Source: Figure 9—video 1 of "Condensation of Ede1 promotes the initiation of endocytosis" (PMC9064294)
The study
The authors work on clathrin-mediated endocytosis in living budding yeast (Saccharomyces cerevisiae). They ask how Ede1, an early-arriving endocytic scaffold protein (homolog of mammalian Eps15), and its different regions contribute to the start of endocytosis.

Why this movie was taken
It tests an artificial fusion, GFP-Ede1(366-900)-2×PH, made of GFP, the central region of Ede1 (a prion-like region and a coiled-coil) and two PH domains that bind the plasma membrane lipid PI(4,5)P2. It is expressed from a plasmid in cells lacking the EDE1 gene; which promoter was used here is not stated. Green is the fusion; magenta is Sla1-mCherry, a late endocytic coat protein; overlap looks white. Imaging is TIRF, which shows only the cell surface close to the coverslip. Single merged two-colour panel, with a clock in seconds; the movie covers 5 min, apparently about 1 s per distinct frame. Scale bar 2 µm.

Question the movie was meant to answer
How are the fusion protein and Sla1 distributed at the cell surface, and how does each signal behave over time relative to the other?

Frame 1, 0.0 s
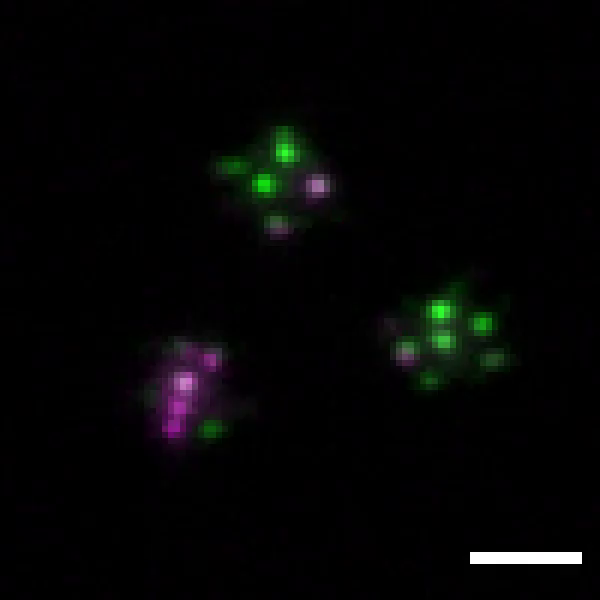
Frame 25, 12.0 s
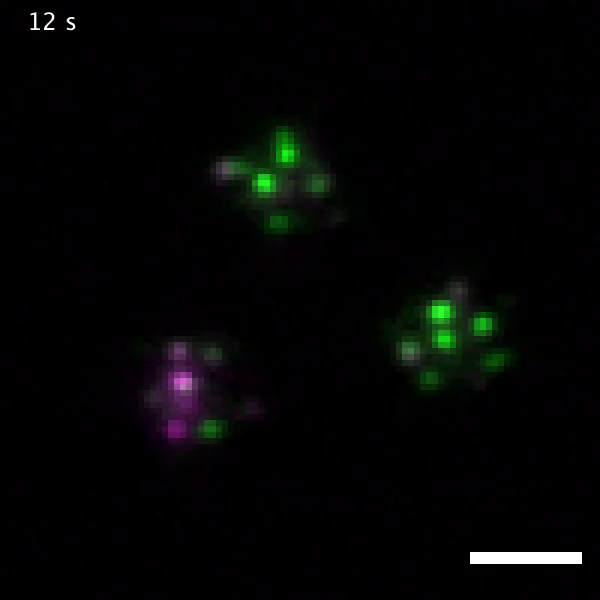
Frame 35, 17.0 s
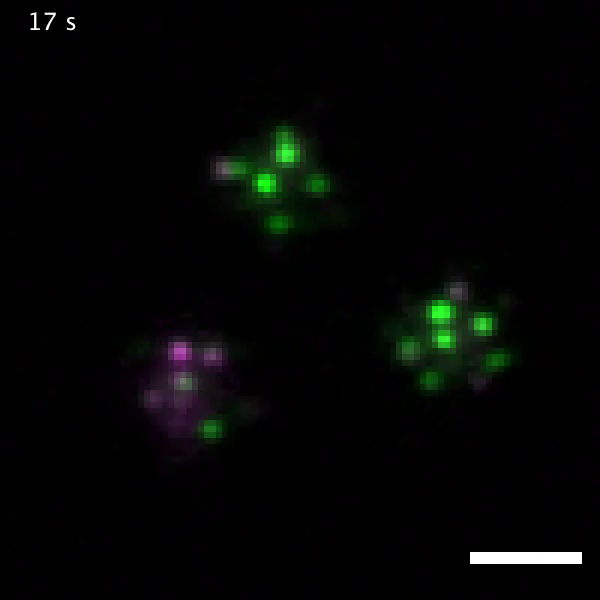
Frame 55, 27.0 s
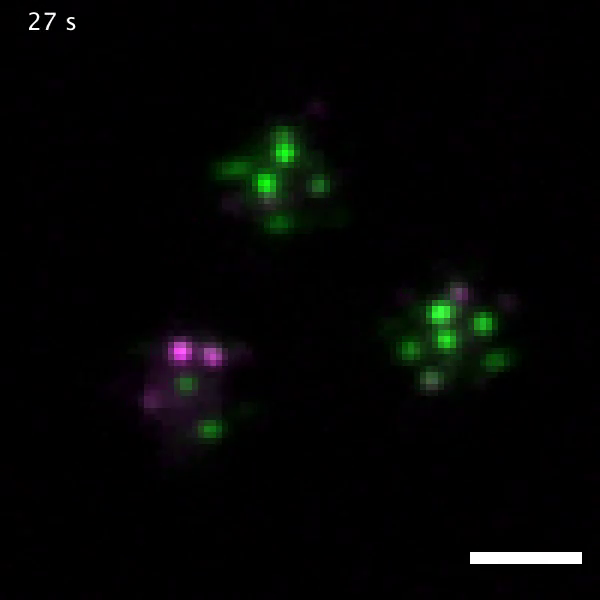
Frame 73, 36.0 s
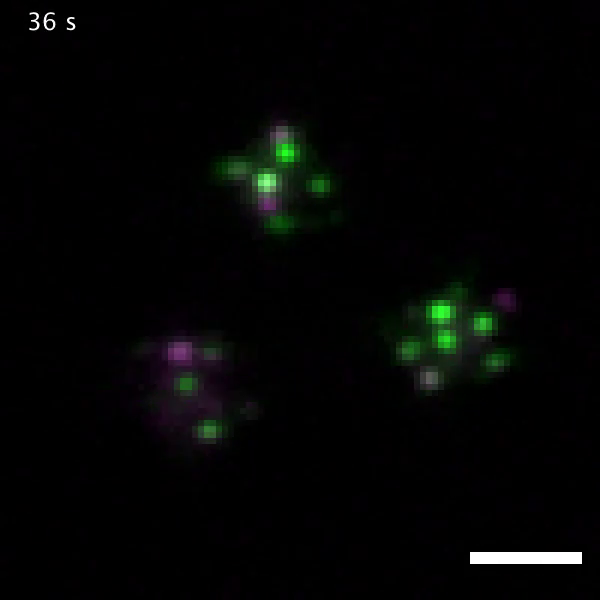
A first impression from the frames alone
Tethered Ede1 core persists as a reusable platform while Sla1 coats come and go on it. Seen in frames: fusion clusters stay recognisable for 300 s while Sla1 is gained and lost several times on the same cluster (brightest cluster coated at 75, 118-128, 166-171, 231-240 and 291 s, bare or nearly bare at 92-94, 145, 197-211 and 257-274 s). Established knowledge: native Ede1 leaves around the time of internalization, so one scaffold patch normally serves one event. Inference: early scaffold departure is not needed for the late coat to complete its cycle. Clustering plus PI(4,5)P2 binding, without the EH domains or C-terminus, turns a single-use site into a hotspot. Whether each round produces a vesicle is not shown.

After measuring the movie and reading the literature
Lasting scaffold patches host repeated endocytic coats
Patches of an artificial membrane-tethered Ede1 fragment stay put on yeast cells for minutes while the late coat protein Sla1 gathers on them and leaves several times over, which is real but is what the source paper itself reports and plots.

What cannot be tested here comes first: there is no scission marker, no movie of 2xPH alone or of full-length Ede1 with Sla1, and TIRF cannot separate sites inside one cluster. Cause and vesicle formation therefore stay inferred.

Endocytosis in yeast normally uses an Ede1 patch once: native Ede1 lasts 1-2 minutes at a site (cited in the paper). Here its core is tied to a membrane lipid. The first reader's observation is correct. Ten of the ten brightest clusters persist for 300 s, and each gains and loses Sla1 three to six times. Only 6% of in-cell positions away from clusters reach three peaks by the same rule. On the third cell's brightest cluster Sla1 peaks at 79, 126, 171, 239 and 292 s and falls to 14-27% of peak in between. Sixty-five of 98 Sla1 tracks peak within 160 nm of a cluster, against 12% expected. Nine of the ten clusters belong to two cells; in the second cell only one bright cluster qualifies and fainter ones fade. Focus changes do not explain it, since clusters in a cell peak at different times with steady green.

The side-view movie confirms persistence in 17 of 17 clusters. Its Sla1 repeats are a weaker test: 2.5 peaks per cluster against 1.4 in the gaps. Sla1 moves inward by a median 82 nm as it is lost, while the fusion does not move; random times give 12 nm, p=0.002. But 41% of controls pass the 50 nm mark that 24 of 37 events pass, and only 6 of 17 clusters show two or more such events. On average, then, coats internalise without the scaffold; repeated internalisation from one patch is suggested, not demonstrated.

Raw green falls 7-9% when Sla1 leaves, which could mean that a little scaffold goes along. A bleed correction of 0.17 turns this into a 3% rise, so it is undecided. Coat intervals are irregular and need no clock.

The interpretation is partly supported. Sla1 can come and go while this scaffold stays: seen. That clustering plus lipid binding is by itself sufficient, or converts a native single-use site into a hotspot, lacks its controls; the authors also call it unclear how the core recruits partners.

None of this is new. The paper says these long-lived sites 'can repeatedly recruit endocytic coat components' and 'do not disassemble after Sla1 internalization', and Figure 9F plots a 300 s kymograph from this movie. Sequential coats at hotspots are also known in mammalian cells (PMC2731173). Only counts and intervals remain, hence the low score.

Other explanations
(1) Each coat takes part of the fusion, then it refills. Raw green falls 7-9% at Sla1 loss (n=42; random-time mean +0.6%), which favours this rival. But the sign depends on channel bleed: -2% at bleed 0.10, +3% at 0.17 (measured off-cluster), +7% at 0.22. Undecided for a small loss; whole-patch replacement is contradicted by continuous green and FRAP, about 3%. (2) Several unresolved sub-sites within or at the edge of one cluster. Not excluded; event offsets 3-160 nm; about 50%, compatible with the main explanation. (3) Focus or TIRF-depth blinking. Contradicted: clusters in one cell peak at different times while green is steady; about 1%. (4) Chance passage of Sla1 patches. Contradicted in TIRF, only weakly in side view; about 2% as a full explanation. (5) Sla1 gathers and disperses without internalising. Average inward shift is against it, but per-event overlap with control is large; about 15% for a substantial share of rounds. (6) A recharge clock: not needed; intervals mean 59 s, CV 0.41, gaps mean 34 s, CV 0.68.

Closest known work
PMC9064294 (source, opened): same movie, same observation, same inference; does not plot events per cluster, offsets or intervals. PMC2731173 (opened): mammalian coated pits form one after another at unresolved hotspots, each with its own auxilin burst; same sequential reuse of a place, but no engineered Ede1/Eps15 scaffold. PMC8813055 (opened): at neuronal endocytic zones Eps15, Itsn1L and HIP1R persist while FCHO1 and PICALM are transient; natural, non-yeast. PMC4299599 (abstract opening only): Ede1 oligomers via the coiled coil organise the early site; reuse not mentioned there. Left as new: only counts and intervals.

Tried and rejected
Scaffold loss per coat cycle: 7-9% raw dip, sign depends on bleed correction, undecided. Clock-like firing: not needed. Side-view peak counts as strong replication: withdrawn, because gaps between clusters also show repeats. 'No magenta saturation' from a seven-frame sample: wrong, 18 of 301 frames touch it. 'Memoryless site' wording: withdrawn, not tested. Per-cluster repeated internalisation: only 6 of 17 clusters show two or more inward events. Track linker merged all cycles of the brightest cluster into one track, so intensity peaks were used for counts and lifetimes may be overestimated there.

